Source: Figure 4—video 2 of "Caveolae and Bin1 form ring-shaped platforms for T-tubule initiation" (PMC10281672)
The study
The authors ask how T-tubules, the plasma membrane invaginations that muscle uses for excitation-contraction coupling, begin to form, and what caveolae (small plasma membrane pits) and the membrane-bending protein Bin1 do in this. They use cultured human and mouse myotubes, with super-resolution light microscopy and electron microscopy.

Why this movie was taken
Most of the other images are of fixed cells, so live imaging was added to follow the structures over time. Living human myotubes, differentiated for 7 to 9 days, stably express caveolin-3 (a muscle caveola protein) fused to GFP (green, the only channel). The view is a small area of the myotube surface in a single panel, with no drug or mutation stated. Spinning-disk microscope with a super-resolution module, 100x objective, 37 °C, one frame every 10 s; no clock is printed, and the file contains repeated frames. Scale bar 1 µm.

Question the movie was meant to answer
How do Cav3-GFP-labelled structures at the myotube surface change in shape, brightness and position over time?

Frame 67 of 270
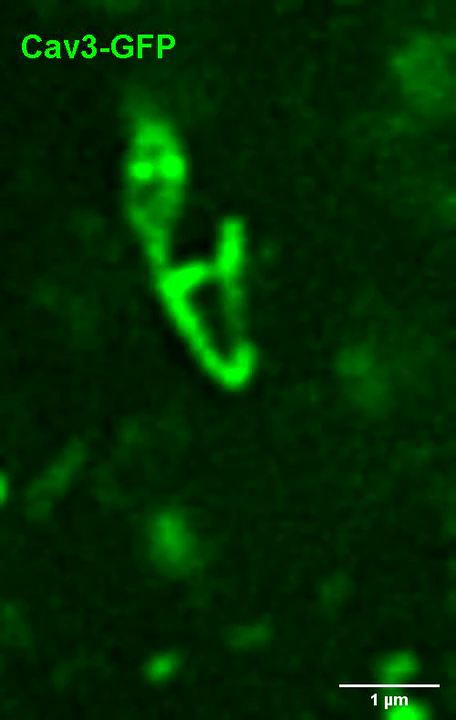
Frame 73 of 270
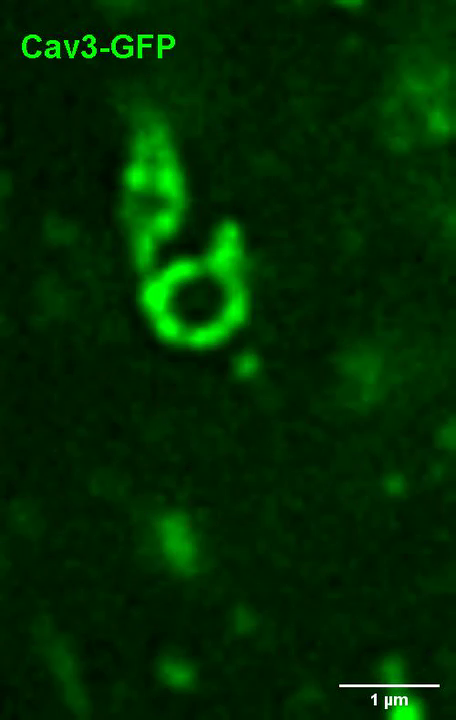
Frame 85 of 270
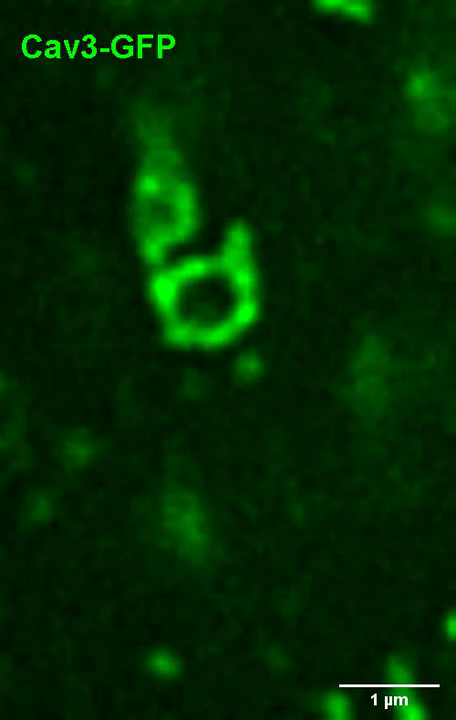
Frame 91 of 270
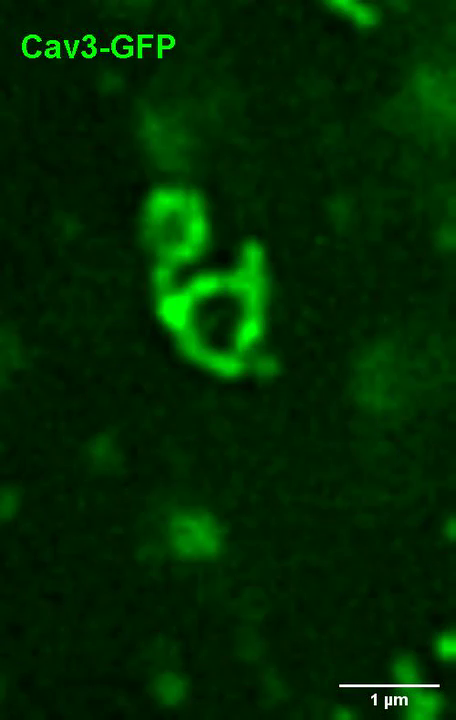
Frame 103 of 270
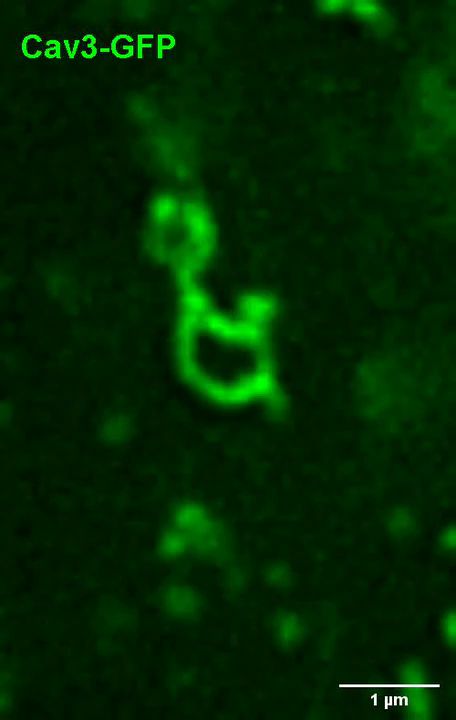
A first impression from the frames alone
Stretch, faint line and final process share one axis, as if the ring sat beside a hidden track. Seen: the spur and adjoining wall form a nearly straight line at 67-69, with the tip pulled along it. A faint straight line over 1 µm long lies beyond the far end at 79-84. At 251 the aligned walls become a straight bar, and at 259-267 the process points the same way. Measured relative to the ring, the early faint line and the final process lie in roughly the same place and direction (my estimate from the sheets). Inference: a persistent linear structure, such as a microtubule, actin bundle or pre-existing Cav3-poor tubule, may guide the pulls and template the outgrowth. Random pulling would not favour one axis, although the 91-107 stretch points more obliquely.

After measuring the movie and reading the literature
Passing line and later tubule nearly coincide, once
In one living muscle cell a faint caveolin-3 line flashed up once beside a membrane ring, and about three minutes later the ring sent out a tubule along nearly the same path; a shared unseen guide is possible but was never imaged, and chance is not excluded.

The test that would show a guide cannot be run here: no filament or membrane dye was imaged, and there is one outgrowth in the movie. The claim that one axis persists came out against.

T-tubules of young myotubes run mostly along the cell, and the authors propose that they start from caveolin-3 rings. The first reader suggested that this ring lies beside a hidden track.

The file has 45 true images, so the faint line at 79 is a single image. It is real, about 1.6 µm long. Relative to the ring it lies within about 0.1-0.15 µm and 6 degrees of the process three minutes later, in 1 of 1 outgrowths. Rough drift correction gives a similar match.

The line does not persist. It is gone at the next time point, and the ring-registered median of 85-246 shows no ridge, although the same measure finds the line at 79 and the process at 259-265. This excludes a lasting Cav3 structure bright enough to detect; it says nothing about a Cav3-free one. Nor is the axis constant: of 22 images with an elongated ring, 9 lie within 10 degrees of the process and 13 do not. The outgrowth begins obliquely at 253, and the spur changes position after a neighbouring dot joins. Seven other brief streaks lie elsewhere, and chance would give one match in about 3-16% of simulated fields, before allowing for after-the-fact choice.

Some support comes from one ring in Figure 4-video 1. It extends, retracts and about 340 s later elongates on an overlapping path; a straight tubule then appears to run several micrometres on and rounds up. The path is not perfectly straight, and identity between images is inferred. Sampled frames of two Bin1 movies show nothing similar.

The best reading is that a passing Cav3 carrier and the later tubule share the longitudinal cytoskeleton, probably microtubules, known to align along differentiating muscle cells (abstract). Whether they used one filament cannot be told, and plain coincidence remains nearly as likely.

Figure 4B shows the outgrowth, and an author-response image seems to contain the line, uncommented. The source paper is the nearest opened; what remains new is one coincidence and one repeated path. Imaging microtubules and a membrane dye with Cav3 over many rings would decide: outgrowths should lie on structures present beforehand.

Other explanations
1) Coincidence of a passing carrier with the outgrowth, no common guide: 35%. For: 7 of 8 streaks do not match, Monte Carlo 3-16%, post hoc choice. Against: tight fit; same-path re-extension of one ring in video 1.
2) Pre-existing tubule, briefly in focus or briefly filled with Cav3: 9%. For: nascent T-tubules are longitudinal. Against: absent in neighbouring images while the ring looks equally sharp. A Cav3-free tubule cannot be excluded.
3) The ring itself threw out and retracted a process: 5%. For: a ring in video 1 does this. Against: gap between ring and line, ring round at 79.
4) Artefact (splice, compression, display): 3%. The line is in all 6 copies of one real image, in what appears to be the authors' own still, and well above background.

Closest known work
Nearest opened: PMC10281672 (source). Same: ring, outgrowth, longitudinal nascent tubules. Left as new: one streak-outgrowth coincidence and one re-extension on an overlapping path. PMC7381618 (zebrafish T-tubules, opened at search terms): tubules under the plasma membrane stabilised by capture at the contractile apparatus, longitudinal elements; no ring or path reuse in the passages read. PMC10281668 (eLife Insight, opened): ring-to-tubule model only. Abstracts only: PMC1971230 (microtubules form a parallel array along the long axis in muscle differentiation, enough to explain a shared orientation); PMC2821894 and PMC2821893 (microtubules deliver calcium channels to BIN1 at cardiac T-tubules; no outgrowth). Five searches: checks.

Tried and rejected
Whole-image registration for cell drift was contaminated by the ring and disagreed with landmarks. A first line detector gave no output; a faster one finds the line and the process. Automatic principal axis failed on the 79 line and picked other objects at 121 and 133, so the traced centreline is used and those two are not counted. Automatic end-finding in video 1 is noisy, so speed is approximate. Hidden Cav3 signal before outgrowth: looked for with a working positive control, not found. A claim of one persistent axis: rejected on 13 of 22 ring images.

